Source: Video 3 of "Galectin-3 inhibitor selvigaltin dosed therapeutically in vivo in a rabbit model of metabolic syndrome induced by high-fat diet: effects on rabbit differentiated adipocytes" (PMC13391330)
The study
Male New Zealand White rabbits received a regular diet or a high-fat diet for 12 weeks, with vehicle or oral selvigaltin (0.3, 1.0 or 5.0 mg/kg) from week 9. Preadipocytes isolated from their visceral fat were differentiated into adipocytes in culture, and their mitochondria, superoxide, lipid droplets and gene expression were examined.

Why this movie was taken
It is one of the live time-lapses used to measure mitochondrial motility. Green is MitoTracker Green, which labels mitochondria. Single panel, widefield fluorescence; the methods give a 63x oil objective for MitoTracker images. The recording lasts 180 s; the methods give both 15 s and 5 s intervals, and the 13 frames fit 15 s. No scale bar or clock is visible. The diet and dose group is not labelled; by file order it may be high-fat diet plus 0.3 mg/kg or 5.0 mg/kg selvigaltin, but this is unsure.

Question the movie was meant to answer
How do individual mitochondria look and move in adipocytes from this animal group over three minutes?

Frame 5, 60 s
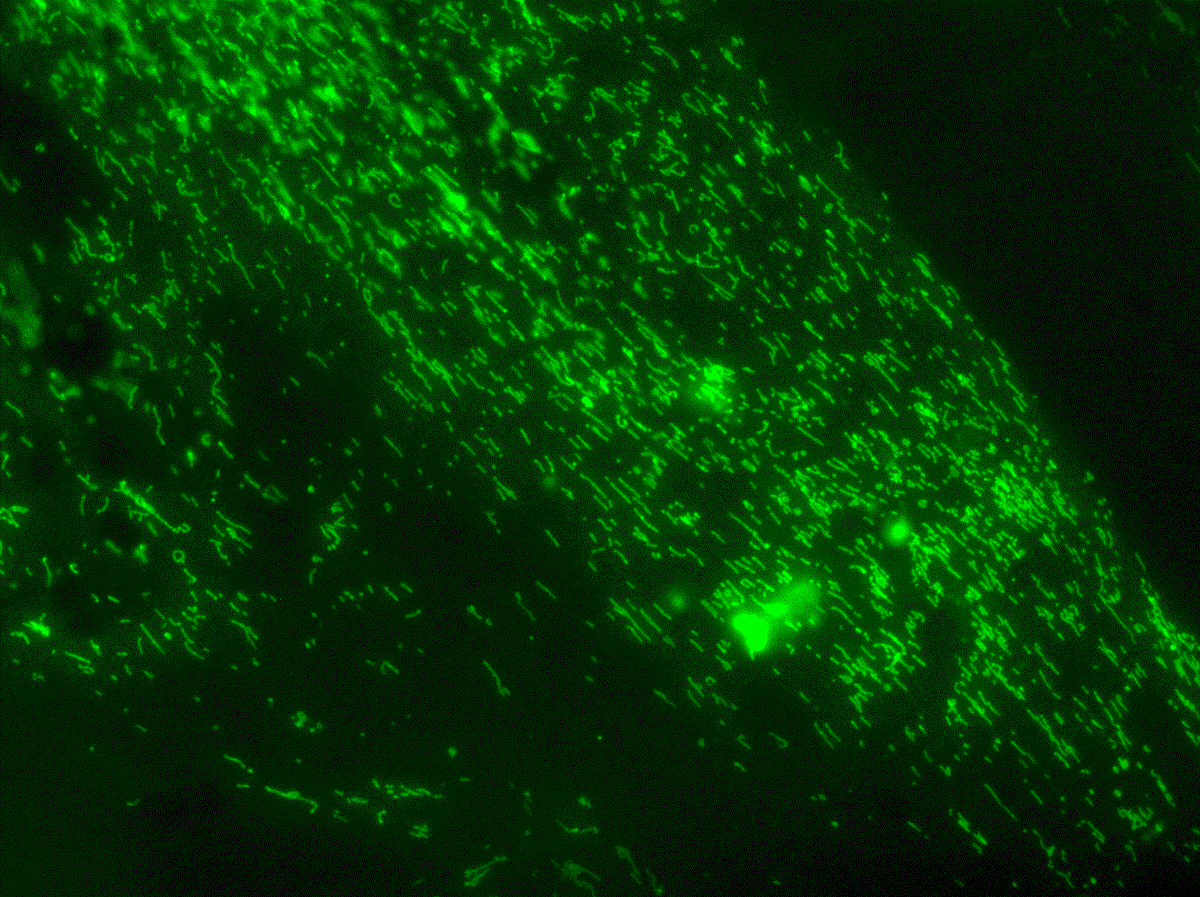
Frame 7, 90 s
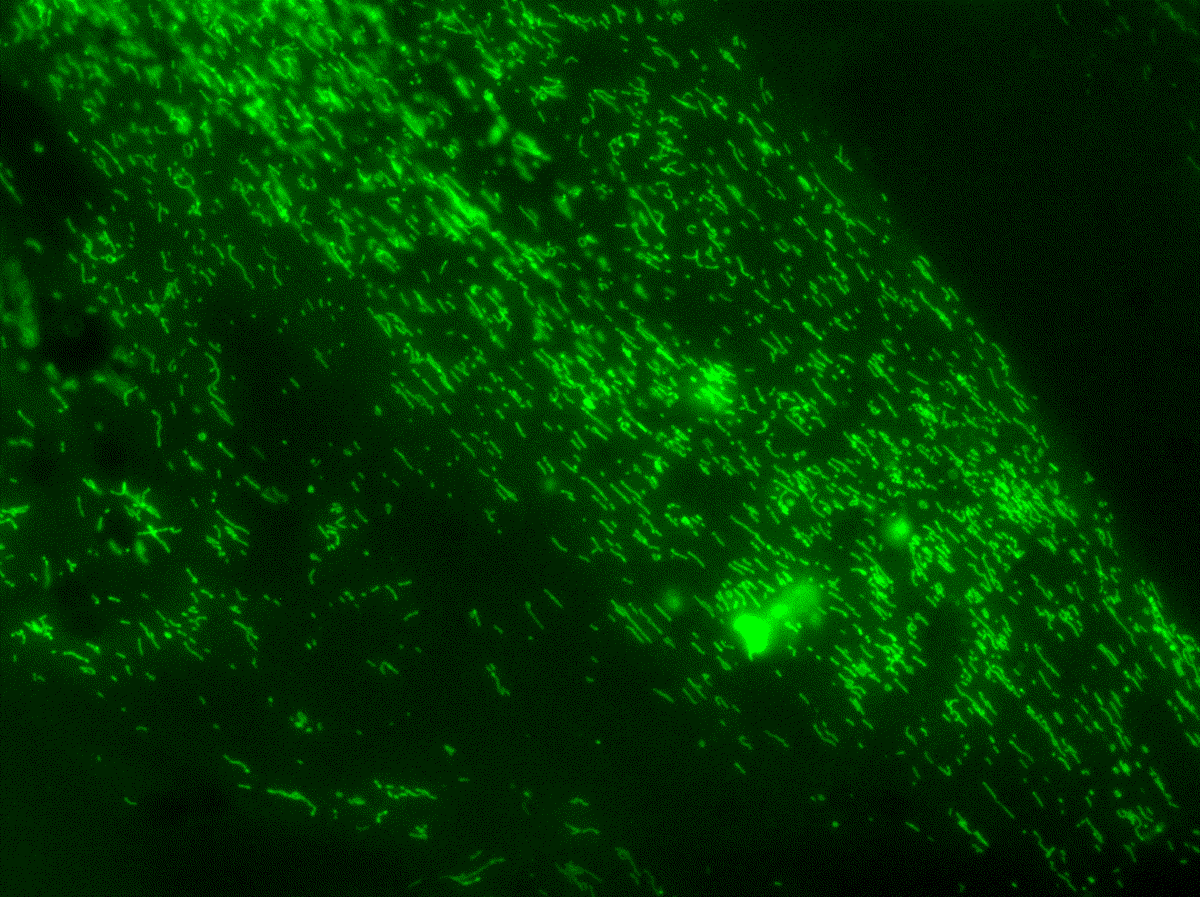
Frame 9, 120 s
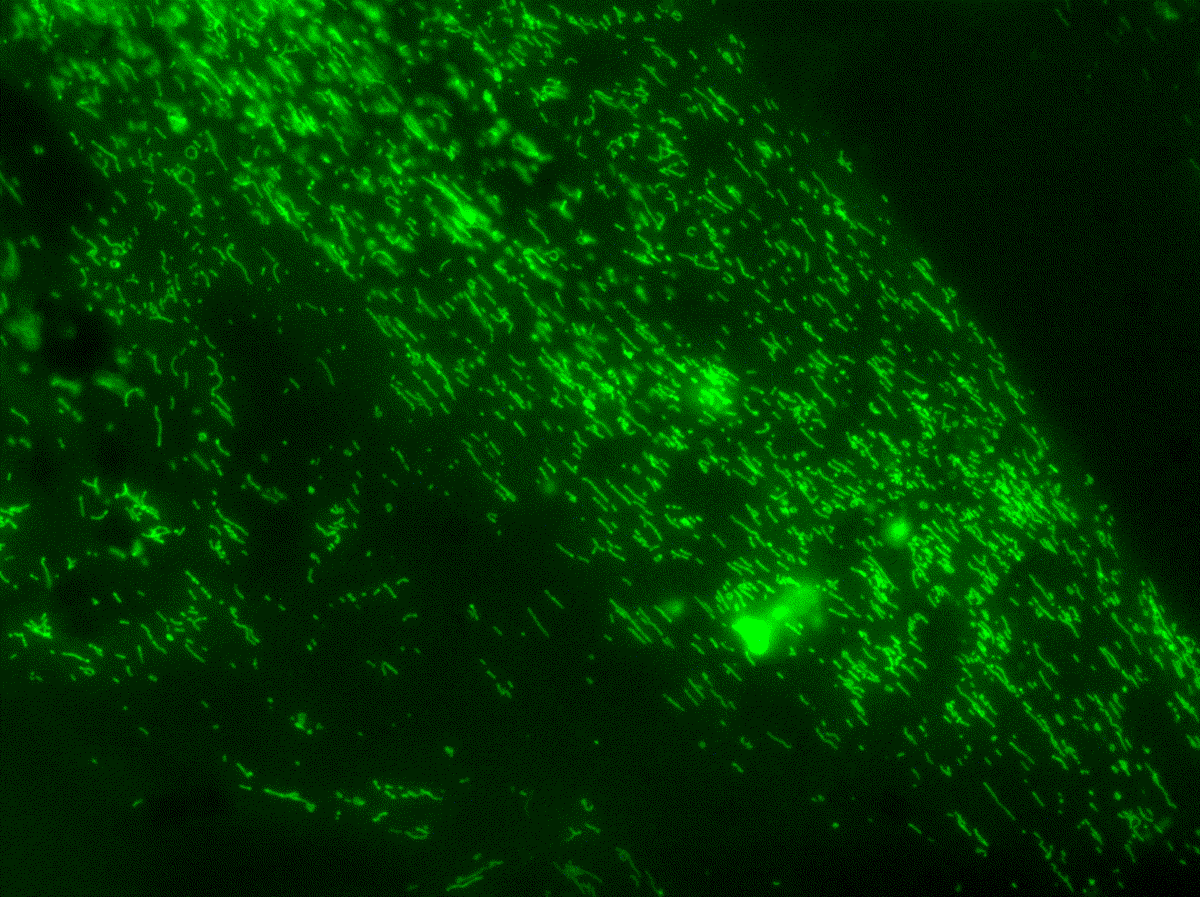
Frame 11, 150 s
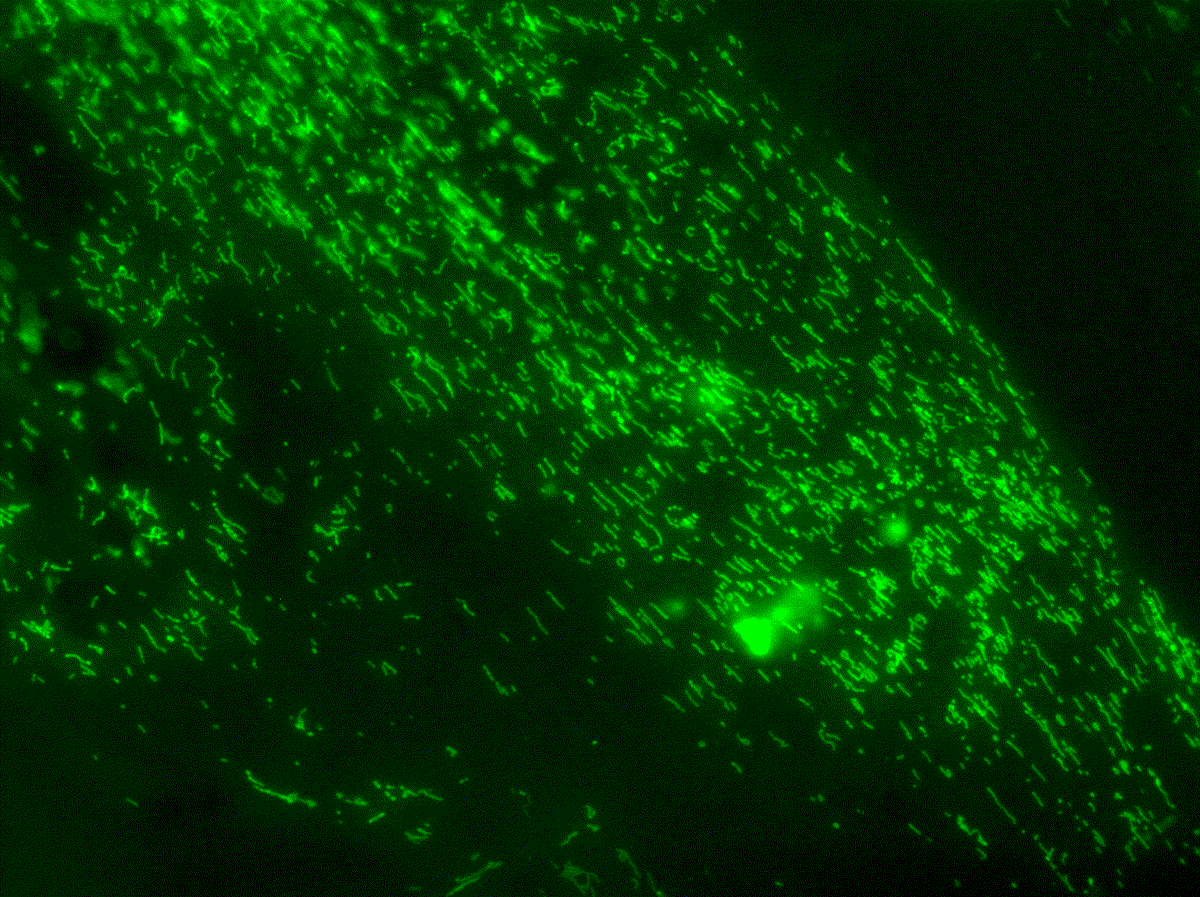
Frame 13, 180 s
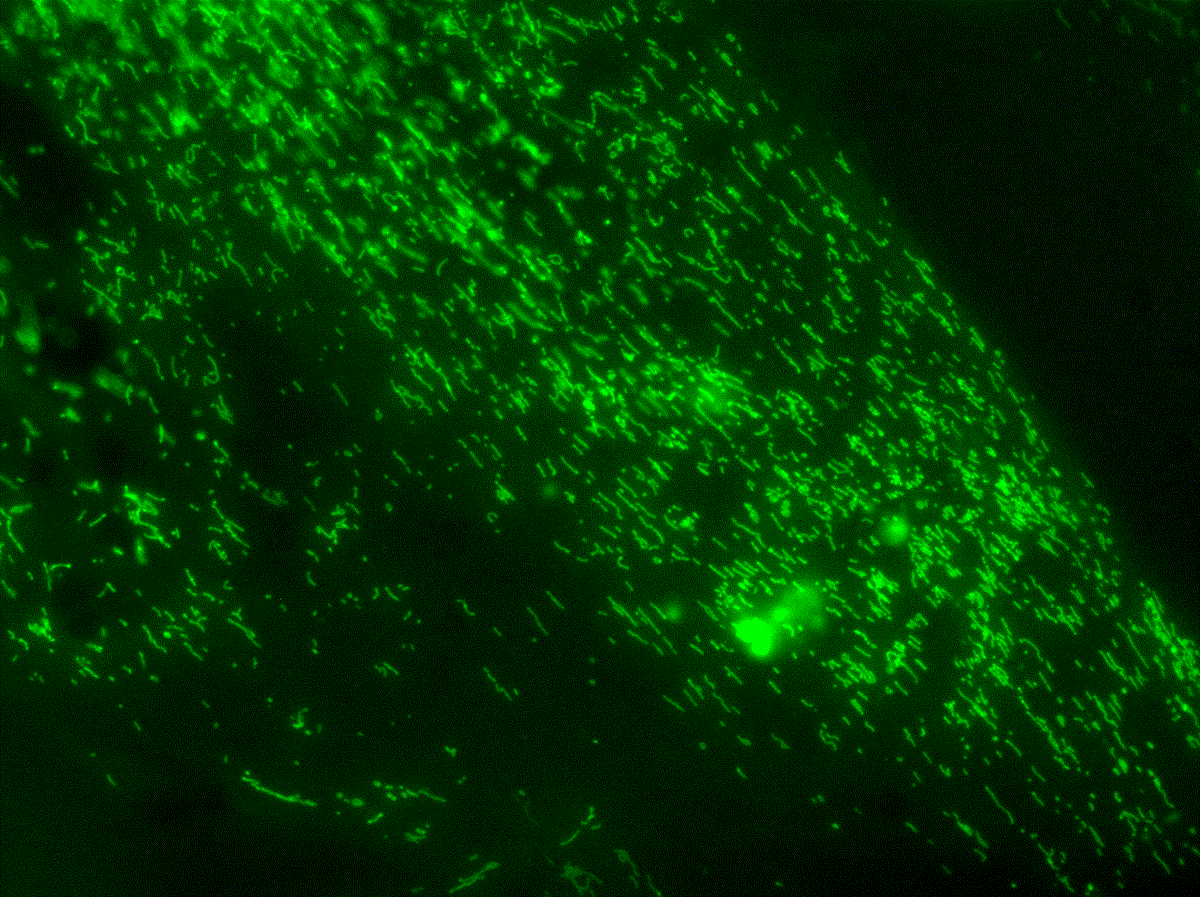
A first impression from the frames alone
A compact mitochondrial cluster unpacks into outward-reaching rods within about a minute. Seen: the body stays compact and round from 0 to 120 s, then from 135 s long rods become distinct around a dimmer blurred core. By 180 s the rods reach outward in several directions, while the intense body nearby keeps its shape. A stable cluster that loosens abruptly suggests a lost tether or an added pull. Inference: mitochondria may have been held around a hidden core (a microtubule-organising site, an actin cage, or an organelle being cleared) and then released. The alternative is a raised mound of cytoplasm that flattened or tilted into focus. A local height change could do this even if the rest of the field stayed sharp.

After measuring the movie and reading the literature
A small mitochondrial crowd loosens, as others do
In one rabbit fat cell, a bright patch of crowded mitochondria lying over an out-of-focus glow loosens over three minutes, but about half of the comparable bright spots in the same movie change at least as fast, so this looks like ordinary rearrangement rather than the release of a special structure.

The cause cannot be tested in this movie: there is one focal plane and no cytoskeletal label. What can be tested is whether the patch loosens, how, and whether that is unusual.

It does loosen. From the first frame it is not one body but crossed mitochondria in focus over a broad blurred glow. The share of signal near its centre falls from 0.65 to 0.46 and its radius of gyration grows from 22.8 to 27.1 px. Drift and bleaching do not explain this.

The timing is mixed. About three quarters of the signal gain in the surrounding ring comes before 120 s; only the core fades late, from 124.6 to 102.0. The pattern of rods also changes somewhat faster after 120 s (correlation 0.606 against 0.681). So the first reader's late step is partly right, but it follows a slow loosening. The rods lie along one main axis, 10-25 degrees off that of the mitochondria around them, and become somewhat more parallel. They do not burst outward in all directions.

It is not unusual. Against matched bright peaks in the same movie, the patch is 5th of 26 for loss of contrast over three minutes and 3rd of 27 after 120 s. Twelve of 26 peaks, the patch included, have a one-minute window at least as steep. In all four other movies opened, some peaks change as much, though this loose measure mixes sliding with refocusing, fragmentation and the natural fading of selected maxima. By eye, two Video2 clumps persist and one in Video5 breaks into beads, a different process.

The best account is ordinary movement, with rods sliding apart over a thick spot; motors and microtubules are inferred. A small height change probably contributes: in-focus signal rises, fine detail sharpens by frame 8, and the central glow dims late. Uniform blur hardly improves the match between frames 9 and 13 (0.606 to at most 0.634), but tilt, or other rods entering focus, is not excluded. A lost tether, cage or organising centre has no direct support.

In the passages and figures read, the source paper reports average speed and length, not local clumps. The nearest opened paper shows actin cycling on groups of mitochondria for 3-5 minutes, with fission and refusion; the related actin wave did not alter motility in control interphase cells. Tubule extension by KIF5B is known. What is left as new is one unlabelled example in a rabbit adipocyte.

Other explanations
1. Height or focus change as the main cause, about 17%. For: centre floor falls 179 to 155 in frames 9-13 while the glow at 24-60 px stays within about 4 levels; in-focus rod signal rises 54.5k to 69.4k; core fine/coarse ratio rises 0.66 to 0.73 by frame 8. Against: that ratio falls again to 0.68-0.70 at frames 12-13 while loosening goes on; uniformly blurring frame 9 or 13 raises their match only from 0.606 to 0.623 or 0.634. That test covers uniform blur only; it does not exclude tilt or other rods entering the focal plane.
2. Release from a tether, actin cage or organising centre, about 5%. For: the late steep core fall. Against: gradual ring gain, one axis, not rare among matched peaks, rods remaining in the core at frame 13, no marker.
3. Phototoxic or dye change, about 3%. No brightness loss in the field and rods stay rod-shaped, unlike the Video5 clump.

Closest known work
Nearest opened: PMC5056443 (passages). Actin assembles for 3-5 min on groups of mitochondria in HeLa, COS-7 and keratinocytes, then leaves. Same: local change in a group within minutes. Differs: actin was imaged, and the result is fission then refusion, not loosening of intact rods.
PMC11076292 (passages): in control interphase cells that actin wave did not affect motility, against it as a driver here.
PMC5932465 (passages): actin cages after CCCP; clusters resolve over hours. Differs in trigger and time.
PMC7478960 (passages): KIF5B extends thin mitochondrial tubules along microtubules; could account for long rods appearing, but neither tubules nor motor are tested here.
PMC10011603 (abstract only): Miro1/TRAK transport by kinesin-1 and dynein.
Left as new: only this one unlabelled example in a rabbit adipocyte; no new principle.

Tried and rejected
Global drift, bleaching, repeated frames: none explains it. Abrupt radial release: rejected. Rarity: rejected after the matched count; the earlier off-peak grid made the patch look more extreme than it is. Uniform blur: insufficient. Intense body as a stable control: its fixed-centre share also falls (0.36 to 0.27) because it drifts; re-centred 0.42 to 0.40. Automatic tracking of two small bodies jumped to neighbours and is not used. The compactness ratio missed the visible fragmentation in Video5 (0.59 to 0.61), so it is insensitive to beading.

